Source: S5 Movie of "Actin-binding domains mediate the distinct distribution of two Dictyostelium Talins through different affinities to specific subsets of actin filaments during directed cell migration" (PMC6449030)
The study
Dictyostelium amoebae have two talins, A and B, proteins that link actin filaments to the cell membrane. The authors express whole talins or pieces of them fused to GFP and film where they sit in moving cells. Both talins carry an actin-binding I/LWEQ domain near the C-terminus; only talin B has an added proline-rich region (PRR) and villin headpiece domain (VHP) after it.

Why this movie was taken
It shows a chimera, the I/LWEQ domain of talin A joined to the PRR and VHP of talin B, tagged with GFP and expressed in talin A-null cells. The cells are starved and aggregating, migrating in streams. Single panel, grey-scale confocal fluorescence; bright means more GFP chimera. One frame every 5 s; the printed clock runs from 00:00 to 01:55 (min:s). Printed scale bar 20 µm in the first frame. The direction of migration is not marked in the frames shown.

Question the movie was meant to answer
Where in migrating, streaming cells is the chimera found, and does its distribution change as the cells move?

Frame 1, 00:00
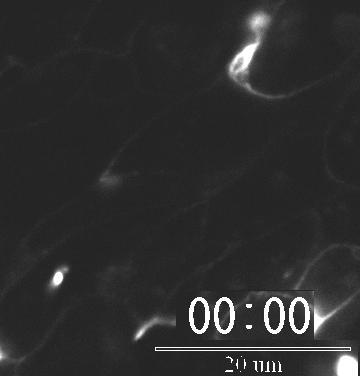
Starved Dictyostelium amoebae aggregate by chemotaxing toward cAMP and following one another head to tail in streams. Actin assembly pushes the front forward while actin and myosin II retract the rear, and talins link this polarised cortex to the membrane. These cells lack talin A. The chimera pairs its actin-binding I/LWEQ domain with talin B's PRR and VHP, so its position tests whether this added tail changes which actin structures, front or rear, the domain favours.

At the start, the chimera is already polarised at the cortex. In the brightest cell it packs into a tapered cap about 4 µm long at one pole and thins along the curved side, while the cell interior stays dark, so little of it appears to be free in the cytosol. Several neighbours show fainter outlines converging on a brighter corner that faces the same way, as expected of aligned streaming cells. The cap's hollow centre may be a vacuole or folded membrane, and brightness differences between cells probably include variable expression. The narrow shape of these poles hints at retracting rears, but a still frame cannot tell rear from front. Movement over the next frames must decide.

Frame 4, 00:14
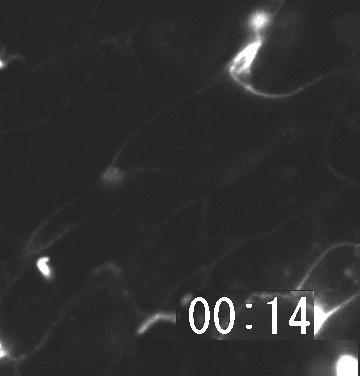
The chimera-rich poles now begin to behave like rears. In the faint cell near the middle of the field, the bright corner draws in about 0.5 µm over 14 s, toward the body marked by its two diverging edges. The bent arm below it also shortens slightly toward its own cell, and the bright poles at the left edge come further into view along roughly the same direction. These small shifts suggest that the chimera sits on actin being pulled forward by rear contraction, although focus drift could contribute.

The brightest cell hardly moves, and its cap keeps its shape and position. The pool is therefore stable over this interval, either because bound molecules stay put or because exchange is balanced, which the movie cannot distinguish.

The compact bright body near the lower left differs: it turns, dims and brightens again, and shifts nearly 2 µm against this trend. It may be a fragment or a cell process crossing the focal plane, so it is weak evidence for either pole.

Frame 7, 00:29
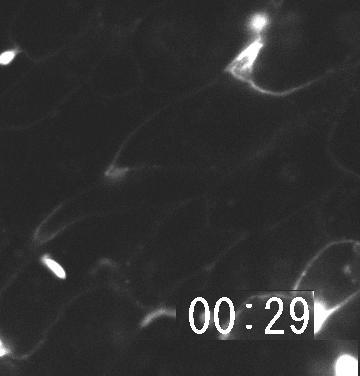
The rears keep retracting with the chimera still on them. In the faint hairpin-shaped cell above the compact bright body, the narrow end advances about 1.5 µm in 15 s toward its open side, roughly 6 µm/min, while the two flanks stay outlined. The bent arm withdraws about 1 µm the same way, and the bright pole at the left edge is drawn fully into view. Several cells retracting in parallel make focus drift a poorer explanation and support rear enrichment. The probable engine is myosin II pulling on actin that the chimera binds, though neither is labelled here.

The middle cell's corner barely advances but sharpens from a blur into a V, which may be refocusing. The brightest cell keeps its cap; only its side corner sharpens to a point, where the middle cell's faint edge meets it, perhaps a follower's contact with its leader's rear.

The compact body straightens into a rod and swings about one end, suggesting a tethered process or fragment.

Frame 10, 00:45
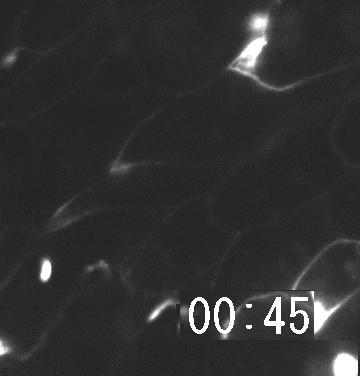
The rears continue to retract and carry the chimera with them. The hairpin-shaped rear gains another 2 µm or so in 16 s, about 7–8 µm/min, and narrows from a rounded U to a V. Its flanks stay labelled as the tip tapers and dims, as expected if a contracting cortex pulls in the last of the tail. The bent arm straightens and draws in about 1 µm the same way. The middle cell's V follows by roughly half that, so these rears are not simply drifting together.

The brightest cell now creeps slightly in this direction too, its curved edge moving about 0.6 µm, with the cap still at its trailing pole. No comparable enrichment appears opposite these rears, although fronts are hard to identify.

The pole at the left edge fades sharply, mostly in the last 10 s. It may have left the focal plane or lost chimera.

The compact body rotates and looks shorter, probably by tilting, but stays behind as the hairpin's tip withdraws, so that rear is not towing it.

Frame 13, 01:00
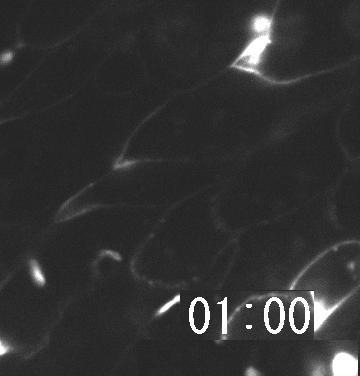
The rears keep advancing with the chimera on them, though the hairpin-shaped one has slowed, gaining a little over 1 µm in 15 s. The middle cell's V follows by about half that, and the brightest cell's curved edge creeps the same way behind an intact cap. Such persistence through retraction suggests a pool replenished or retained on rear actin.

Not every trailing end carries a cap. A cell near the compact body comes into view as a broad, rounded end with a faint, dotted outline, and it edges forward too. Its weak label could reflect low expression, or enrichment may develop mainly where a rear narrows under tension. The dots may be membrane–actin foci.

Ahead of it, a single shared cell border splits into two faint lines. Neighbours may be separating, or a follower's tip may be wedging between them. Either way, no chimera accumulates there.

At the left edge, the bright spot now sits apart from the advancing corner, so it may be shed material rather than a faded pole.

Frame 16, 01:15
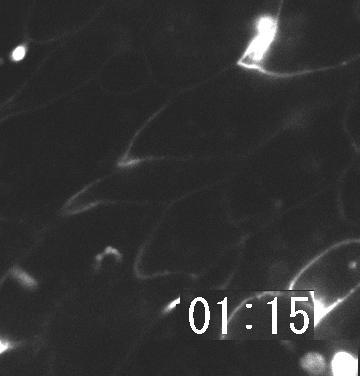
The rears go on retracting with the chimera in place, now including the brightest cell, whose trailing corner advances nearly as far as the hairpin's tip (roughly 1 µm), while the middle cell's V gains about half that. The brightest cell's cap stays at its trailing pole and merges with the round bright body beside it, perhaps because contraction packs the tail cortex together.

The broad, rounded rear reshapes: its base draws forward, its flank straightens and its dotted outline smooths into a continuous line around a sharper corner. Yet no bright cap forms, so narrowing alone does not concentrate the chimera within 15 s. Low expression or slow accumulation could explain this.

The left-edge bright spot brightens and follows its cell's corner, which corrects my suggestion of shed material; it is more likely attached tail. The compact body, by contrast, tumbles and drifts backward, like a loose or loosely tethered fragment. The split border ahead of the rounded rear stays split: its two lines lie about 2 µm apart, slightly farther than before, and the rounded cell's own line fades while the neighbour's brightens. The two cells are probably parting as the rounded rear draws away.

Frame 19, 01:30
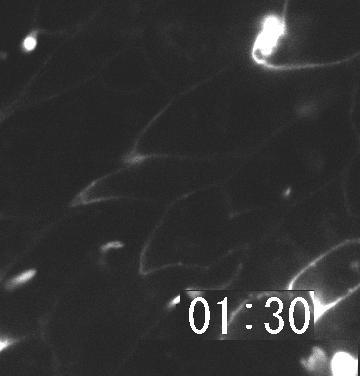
The brightest cell's rear now rounds up as it retracts, and its chimera stays with it. The sharp trailing corner withdraws about 1.7 µm, mostly in the last 10 s, and blunts into a small bright loop around the hollow beside the cap. The middle cell's faint edge, which met this corner, becomes hard to follow over its last micrometre. A contact under tension may have let go, letting the rear cortex recoil, but the edge still points at this rear and the cap's glare could hide its end, so contraction within the rear is an equally good explanation.

The hairpin's tip gains a little over 1 µm. Its flanks now meet just ahead of a short, blurred stub, as if the emptying tail were collapsing together. The middle cell's V acquires a similar stub while advancing almost as far, so its earlier lag has largely closed. The left-edge spot keeps pace with its cell.

The formerly broad rear sharpens further, and the chimera begins to gather in its corner, which brightens by roughly a third while the flank stays faint. Enrichment can therefore start at a rear that lacked it, after the rear has narrowed. Across the gap from this cell, a neighbour's strongly labelled border rises from behind the clock, apparently continuous with the bent arm.

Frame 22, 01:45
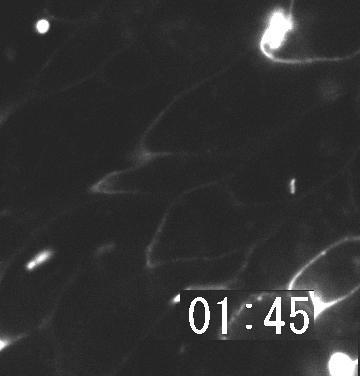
The rears keep retracting with the chimera on them, and the hairpin-shaped one now takes in the last of its tail. The blurred stub behind it disappears as the tip moves forward about 2.5 µm in 15 s, its fastest interval, leaving a clean V, as expected if the collapsing tail is drawn into the rear. The middle cell's V gains about 1 µm, still trailing a hazy stub, and its corner dims and blurs, probably by leaving focus.

In the brightest cell, the trailing corner advances more than 1 µm. The small loop opens toward the cell interior and narrows to a curved cleft between cap and cortex, and the chimera stays bright there. The middle cell's faint edge can again be traced up to this rear's glare, which weakens the idea that a contact let go.

By contrast, the bright pole beside the clock, at lower right, hardly moves yet stays enriched, so retention does not seem to need rapid retraction.

The formerly broad rear also advances about 1 µm, and its corner brightens a little more, well above its base line. It is now a small enriched rear, though far weaker than the brightest cell's cap. The small arched fragment behind it fades, probably by leaving focus, while the compact rod farther back, toward the left edge, flips between short and long profiles, suggesting tumbling.

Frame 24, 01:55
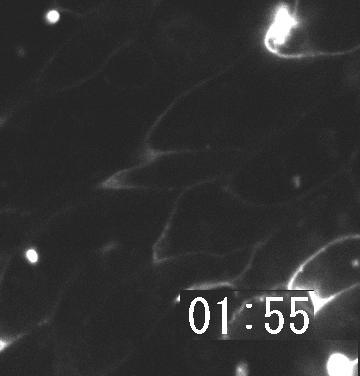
The rears are still retracting with the chimera in place. The hairpin-shaped rear gains about 1 µm in 10 s, about 6 µm/min, and its narrow interior fills with signal until the two flanks blend into a solid wedge. Its cortex is probably packing together as the tail empties, although tail membrane entering the focal plane could look the same. The middle cell's V and the formerly broad rear each advance nearly 1 µm, and the brightest cell's cap follows its rear. The broad rear has become a sharp one whose bright corner now about equals the hairpin's tip, so this rear has gained enrichment while retracting.

The slow cell beside the clock keeps its enriched pole; one spot on its flank fades while another appears nearer the pole, so these foci turn over within seconds.

At upper left, a round body on a thin thread moves steadily in the cells' direction, probably a towed tail remnant.

Through 01:55 the chimera stays at rears, with no clear front enrichment. Joining talin B's PRR and VHP to talin A's actin-binding domain is therefore not enough, in these cells, to draw it to the front.

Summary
Streaming Dictyostelium cells push forward with actin at the front and pull in their rears, probably by myosin II contraction of cortical actin. The chimera reports which of these actin structures its actin-binding domain favours. At 00:00 it already outlined cell borders and formed a bright cap at one pole of the brightest cell, leaving the interior dark. Retraction over the following frames showed that the enriched poles were rears.

The hairpin-shaped rear advanced about 8.5 µm between 00:29 and 01:55 (roughly 6 µm/min), tapering and then filling with signal. The middle cell's rear advanced about 5.5 µm over the whole movie; its corner brightened until 01:15, then blurred and dimmed, probably by leaving focus. The brightest cell barely moved until 00:30, then retracted; its trailing corner rounded up between 01:15 and 01:30 while its cap persisted. A slow cell beside the clock also kept its enriched pole. One broad rear, clear from 01:00, sharpened and, from 01:15 on, gathered chimera in its corner until it matched the hairpin's tip. As it drew away, its border with a neighbour split and stayed split.

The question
The movie largely answers it. The chimera sits along the cortex and is enriched at the rear in several cells, most strongly in the brightest one. Comparing 00:00, 00:29, 01:00, 01:30 and 01:55 shows the poles moving toward their own cell bodies with the label still on them. Placement is therefore maintained during movement, while its strength changes: caps compact, tips taper or fill, and one weak rear becomes enriched.

The paper's other movies give the comparison. Talin B's I/LWEQ domain alone trails at rears (S3), the same domain with PRR–VHP gathers at leading ends (S2), and PRR–VHP alone is mostly cytosolic with bright leading ends (S4). The chimera carries the same tail as S2 yet stays at rears, so PRR–VHP does not bring talin A's domain forward; the I/LWEQ domain matters too. Limits remain: direction was inferred from motion, few fronts can be identified, the caps are saturated in a single focal plane, and the host lacks talin A rather than talin B.

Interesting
1. The broad rear's corner signal rose by roughly 70% above background between 01:00 and 01:55, without a matching rise along its base. Enrichment may build as a rear narrows and its actin comes under tension; in other Dictyostelium work, a myosin motor probe preferred stretched actin of the rear cortex (PMC3192770). I am confident of the rise, not its cause, because focus shifts and the slow cell keeps its pole without fast retraction. Test: co-express a cytosolic volume marker, and use FRAP with and without myosin II inhibition.

2. The brightest cell's corner blunts and speeds up between 01:15 and 01:30, as the middle cell's edge becomes hard to follow near it. A follower's adhesion may have released, but the edge can be traced to the rear's glare again by 01:45, so contraction within the rear may suffice. Confidence is low. Test: image z-stacks with an adhesion-protein marker, or cut contacts by laser.

3. Bright compact bodies tumble or travel with cells; a round one on a thread moves about 3.6 µm from 01:30 to 01:55. It may be a towed tail remnant or a migrasome, which aggregating Dictyostelium form on retraction fibres (PMC12887596). The roughly 3.5 µm rod, which tumbles without changing its greatest length, could instead be a residual bacterium. Confidence is low. Test: membrane and DNA dyes, plus untransformed cells.

